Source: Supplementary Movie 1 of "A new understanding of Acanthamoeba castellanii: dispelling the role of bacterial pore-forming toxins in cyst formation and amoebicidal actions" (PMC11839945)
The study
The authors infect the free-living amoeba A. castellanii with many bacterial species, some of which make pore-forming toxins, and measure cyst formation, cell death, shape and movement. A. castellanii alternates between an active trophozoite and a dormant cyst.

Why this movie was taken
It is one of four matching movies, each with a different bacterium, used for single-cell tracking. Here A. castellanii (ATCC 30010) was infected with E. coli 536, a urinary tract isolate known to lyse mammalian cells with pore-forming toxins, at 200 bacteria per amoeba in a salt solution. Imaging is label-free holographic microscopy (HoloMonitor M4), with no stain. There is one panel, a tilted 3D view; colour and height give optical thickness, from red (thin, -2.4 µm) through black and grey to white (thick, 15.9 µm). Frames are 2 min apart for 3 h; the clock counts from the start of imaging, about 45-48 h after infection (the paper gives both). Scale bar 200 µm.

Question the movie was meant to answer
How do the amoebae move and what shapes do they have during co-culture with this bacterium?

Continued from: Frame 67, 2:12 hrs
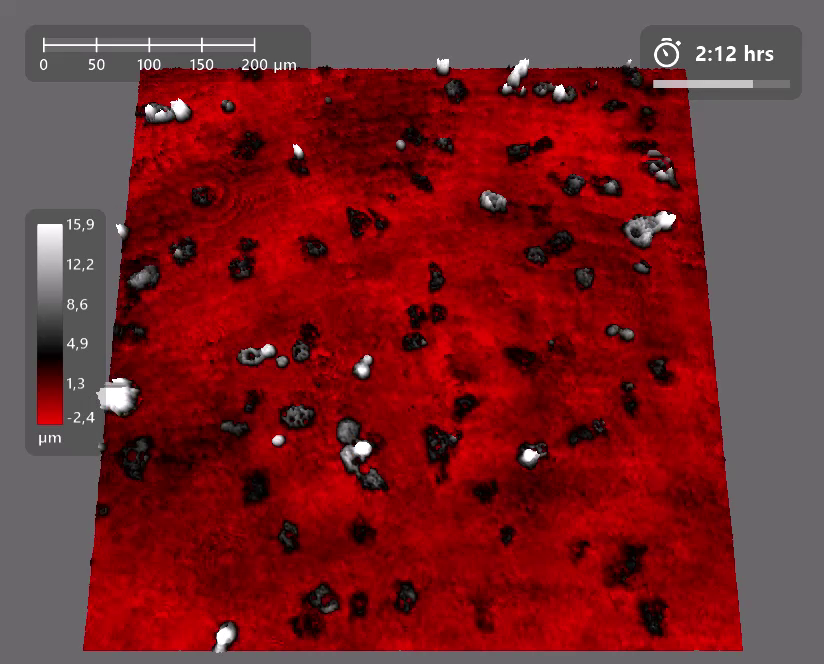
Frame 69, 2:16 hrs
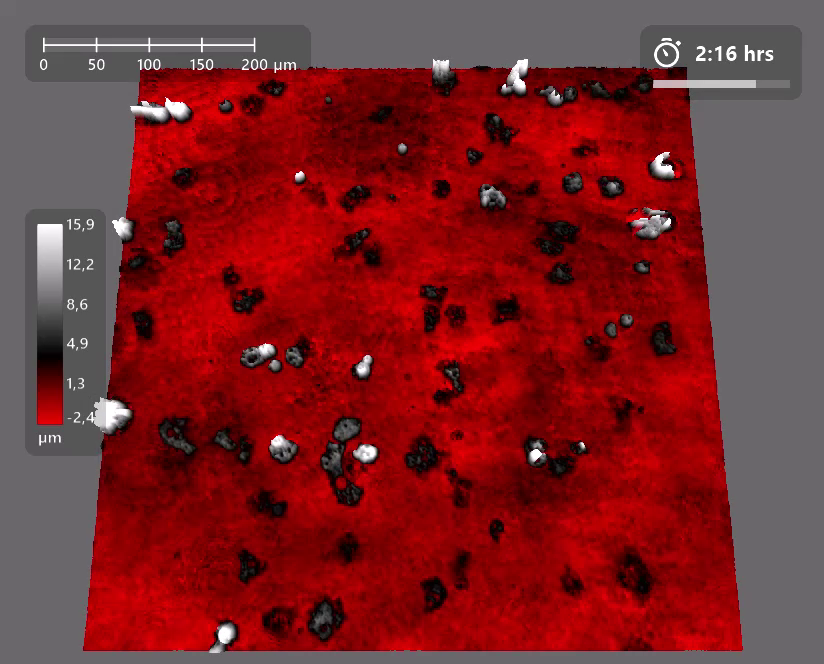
The trophozoites are still making and breaking contacts within minutes, and three encounters with compact bodies differ. In the group left of and below the pair, an elongated trophozoite peels away from the bright compact body, opening a clear gap by 2:16. The body broadens slightly but hardly shifts, so the trophozoite released its adhesion without dragging it. This neither confirms nor excludes slow crawling by the body.

Meanwhile, the flat, pitted amoeba crawls at least 30 µm onto or around the small round body, reaching it by 2:14. The body keeps its place and height at the crawler's edge, fitting an anchored cyst or a dead cell. Partial engulfment would look similar, but no enclosing cup is resolved. In the upper left, the dragged body slows to a halt as its flat amoeba draws ahead and leaves it, so it had little or no movement of its own.

Near mid-field, flat cells regroup and two come into contact by 2:16. The paired bodies and the ring-like cell left of them stay put, so locomotion remains strong but confined to part of the population.

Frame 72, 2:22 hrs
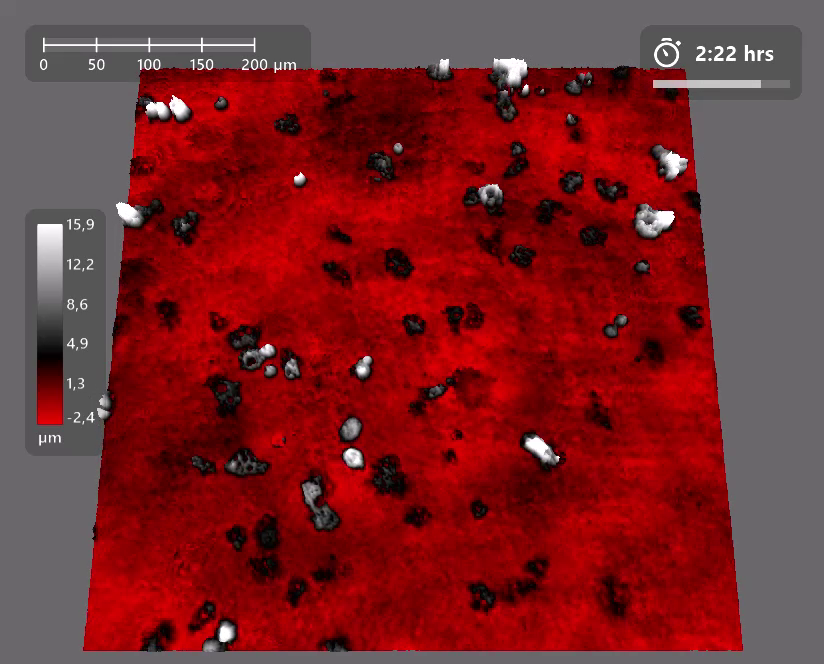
The trophozoites keep crawling at several µm per minute, and contact with compact bodies neither stops nor holds them. In the group below the pair, the elongated amoeba draws away by roughly 35 µm. The hole it seemed to enclose opens to its edge by 2:22, so it was probably a gap between curved lobes, or between two touching cells, rather than a vacuole. The bright body it left shifts only about 10 µm, again without a visible carrier; this is weak support for slow crawling. Beside it, the smooth trophozoite that crawled away from the pair has stopped, become oval and begun to thicken.

The pitted amoeba leaves the small round body by 2:20, and the body then loses its height in place at 2:22. Its earlier loss reversed, so phase error is more likely than lysis or uptake.

The lower-middle compact cell becomes a tall bar as its flat neighbour presses in, probably two overlapping cells. Another crawler reaches the ring-like cell left of the pair, which keeps its place and pit.

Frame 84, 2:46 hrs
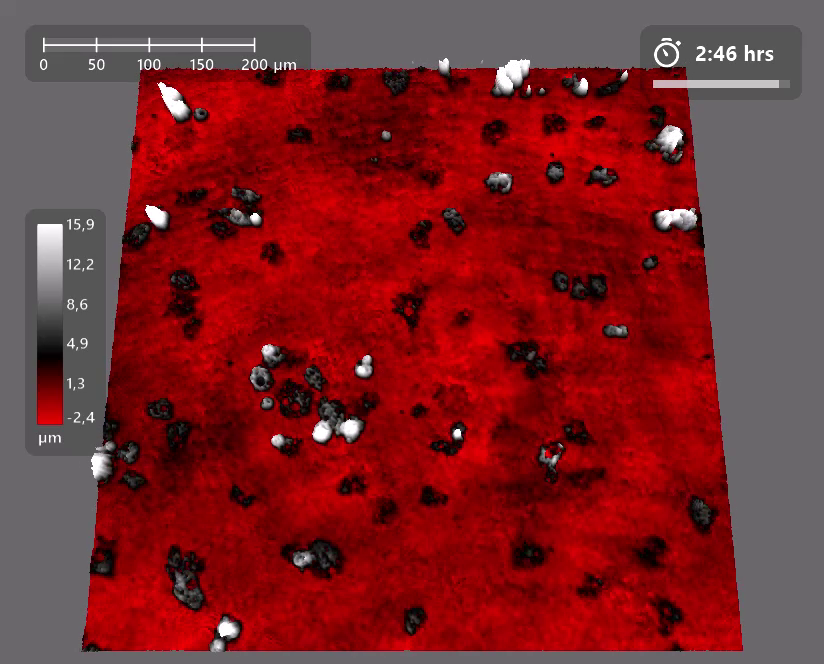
The trophozoites still crawl, deform and move compact neighbours, and two of them show rounding in progress. Left of the pair, a crawler climbs over a small anchored body at 2:24-2:26, rounds up on it into one thick profile by 2:30, then spreads and slides aside from 2:38, leaving the body in place. Below the pair, the smooth trophozoite stays still, becomes nearly circular by 2:28 and keeps thickening. This could be rest or early encystment, but no wall is resolved.

The large elongated amoeba in the lower left travels roughly 120 µm in 20 min, about 6 µm/min. It narrows to a waist at 2:26, broadens around a closed hole by 2:34, then narrows again. This fits one large, lobed cell better than a completed division.

The bright body below the pair shifts about 15 µm by 2:30 without a visible carrier, but later reverses direction as flat cells touch it, suggesting pushing. Near the lower edge, another compact cell creeps about 20 µm between 2:36 and 2:46, mostly untouched, so it is probably a rounded trophozoite. In the upper left, the previously dragged body goes off with another flat amoeba and reappears beside one about 60 µm away by 2:44. Carriage is likely; uptake is not shown.

Dropouts of the small round body at 2:22, 2:30 and 2:36 all reverse in place, as expected of phase error.

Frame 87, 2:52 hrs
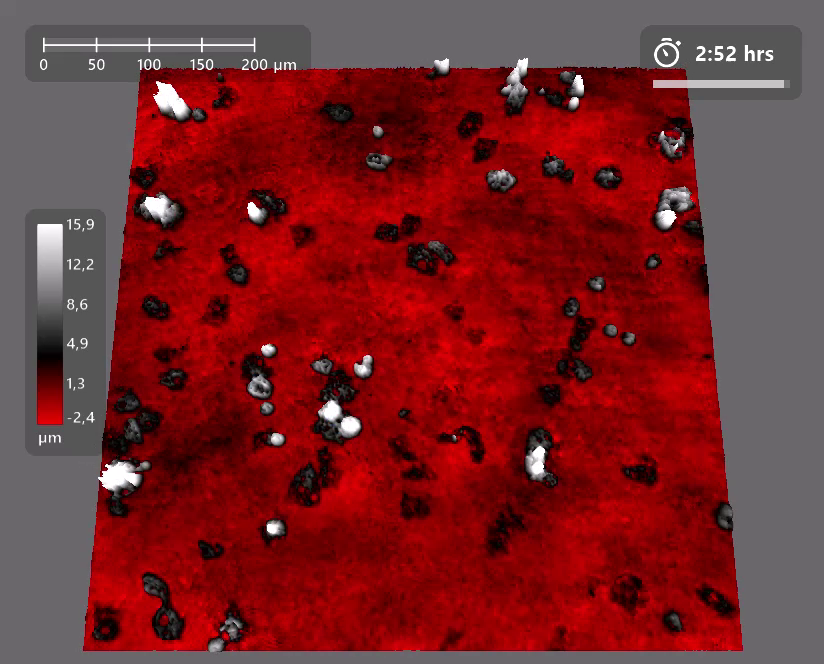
Most trophozoites keep crawling with a working actin and adhesion system, and one structure raises the possibility of cell division. In the lower left, the large waisted amoeba becomes two lobes joined by a narrow bridge. In the Neff strain, uninucleate cells round up and divide without a bridge, whereas multinucleate ones stretch apart with one [PMC7374626]. A lobed cell remains as likely, because this amoeba has narrowed and broadened repeatedly without parting. At right, a small doublet opens into two round bodies by 2:50, but these are two cells that arrived separately near 2:04, parted, and closed up again at 2:26-2:30. Their separation is therefore contact ending, not cytokinesis.

Near the lower edge, a flat trophozoite pulls off a compact body by 2:50. The body travels about 40 µm and keeps moving after release, as it had before the contact, which favours a motile rounded trophozoite over a cyst. Left of the pair, the crawler that had rounded over the anchored small body is clear of it by 2:52.

Of two bright round bodies left of mid-field, one shifts roughly 25 µm beside flat cells, probably pushed, while the other holds. The ring-like lower-middle cell reads solid again from 2:48, as expected of phase error.

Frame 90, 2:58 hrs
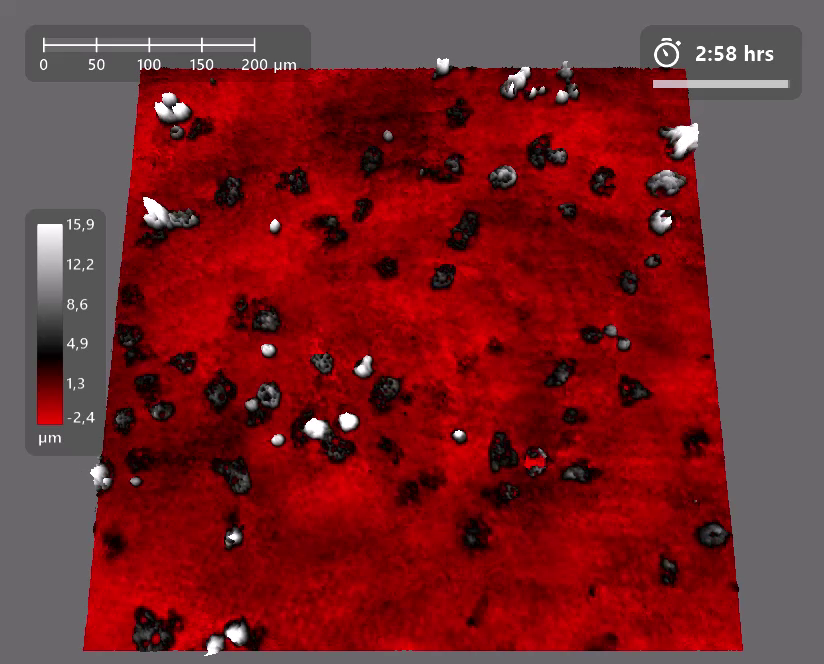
The trophozoites are still polarizing, contracting and crawling at the end of the recording, so E. coli 536 has not broadly disabled the motile population in these three hours. In the lower left, the two lobes draw together by 2:54 and form one broad, pitted mass by 2:58. This weakens my suggestion of division and favours a lobed cell contracting, or two adherent cells regrouping. The two small round cells at right stay a few µm apart and hardly move, as two separate resting cells would.

A compact cell in the lower left travels about 40 µm in 6 min, lowers at 2:56 and then shows a flat margin; it is probably a rounded trophozoite, though a carrier could look similar. By contrast, an upper-left body shifts roughly 20 µm as a flat amoeba leaves, then holds still, as a dragged cyst or dead cell would. One of the two bright bodies left of mid-field moves off with a flat cell beneath it, probably carried.

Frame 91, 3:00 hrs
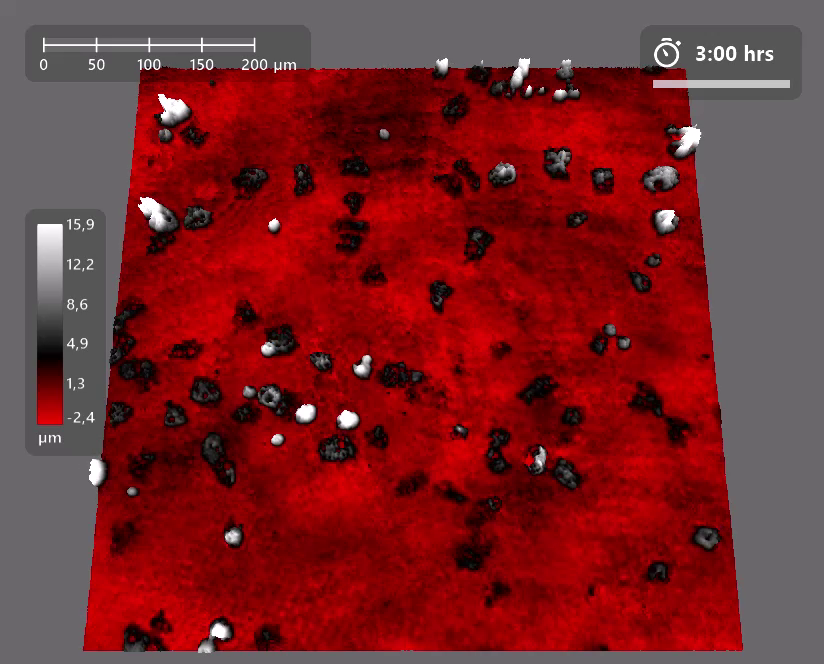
At the end of the recording the trophozoites still crawl and change shape within a single two-minute interval, so actin turnover and adhesion remain intact in much of the population beside E. coli 536. Left of mid-field, a flat amoeba advances roughly 25 µm to touch a small, smooth body. The body hardly moves, as expected of an anchored cyst or a dead cell.

Of the two bright bodies below it, one shifts about 15-20 µm and now lies clear of the flat cell it overlapped. Carriage followed by release is possible, but with no carrier now visible, "probably carried" was too firm. Its partner shifts only a few µm. The compact lower-left cell is round again without its flat margin, consistent with contraction or departure of a neighbour.

Right of mid-field, the anchored small body loses height in place once more. It has dropped out and recovered many times since the start, so this is almost certainly phase error, although the recording ends before it could return. The two small round cells at right are unchanged.

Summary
Two days into co-culture, many *A. castellanii* trophozoites still crawl by cycles of protrusion, adhesion and rear release, presumably driven by actin. Flat amoebae typically move a few µm/min, with bursts above 10 µm/min (1:06). One large amoeba can be followed, through brief contacts, from the upper left to the lower edge: about 0.9 mm in 3 h, roughly 5 µm/min. Most contacts are brief.

Compact bodies are mixed. The lower member of the pair and several small bodies hold their place, fitting anchored cysts or dead cells. Others are rounded trophozoites: the pair's thick upper profile spreads and crawls off at 0:56-1:06, and a bright body below it moves about 80 µm between 1:48 and 2:02, mostly without a visible carrier. Others are dragged (2:02-2:14). Most sudden height losses reverse in place, favouring phase error over lysis.

One note needs qualifying: the ring-shaped cell in the upper half is not fixed but creeps about 75 µm by 2:16. A second ring-like cell, left of the pair, stays nearer its place. No cyst wall, confirmed lysis, bacterial uptake or completed division is seen.

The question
The movie answers the question partly. Alongside E. coli 536, trophozoites crawl individually, with irregular, elongated, lobed or pitted outlines, while other amoebae are compact and slow or stationary. Numbers of flat and thick objects show no clear trend across the three hours, so motility is not broadly lost at this late stage. In the three matching movies the amoebae relocate no faster: after 30 min, about a quarter of the occupied ground is still occupied here, against over half with R. eutropha and about 30% with the other two bacteria.

The movie does not give the fractions of cysts, rounded trophozoites and dead cells, because walls and viability are not resolved. With one field per bacterium and no uninfected control, it cannot show whether toxins alter speed or shape. Earlier responses fall outside it.

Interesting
First, crawlers repeatedly round up over small anchored bodies and then leave (the pair, 0:26-1:06; left of it, 2:24-2:52). They may be attempting to engulf a cyst or dead cell, or merely resting. Confidence in the behaviour is good, in its purpose low. Membrane and cellulose-wall labels with confocal imaging would tell.

Second, one trophozoite stops after 2:02, becomes circular and thickens over about 40 min. This could be early encystment, reversible rest or injury; confidence in encystment is low. Longer imaging with calcofluor and a viability dye would decide.

Third, the large amoeba forms two lobes on a narrow bridge (2:50-2:52), then regroups. Multinucleate Neff cells divide by such stretching [PMC7374626], but here no separation follows. Confidence in division is low; a nuclear label would test it. The doublet at right is not division: its two cells arrived separately and had already met and parted before 2:22.

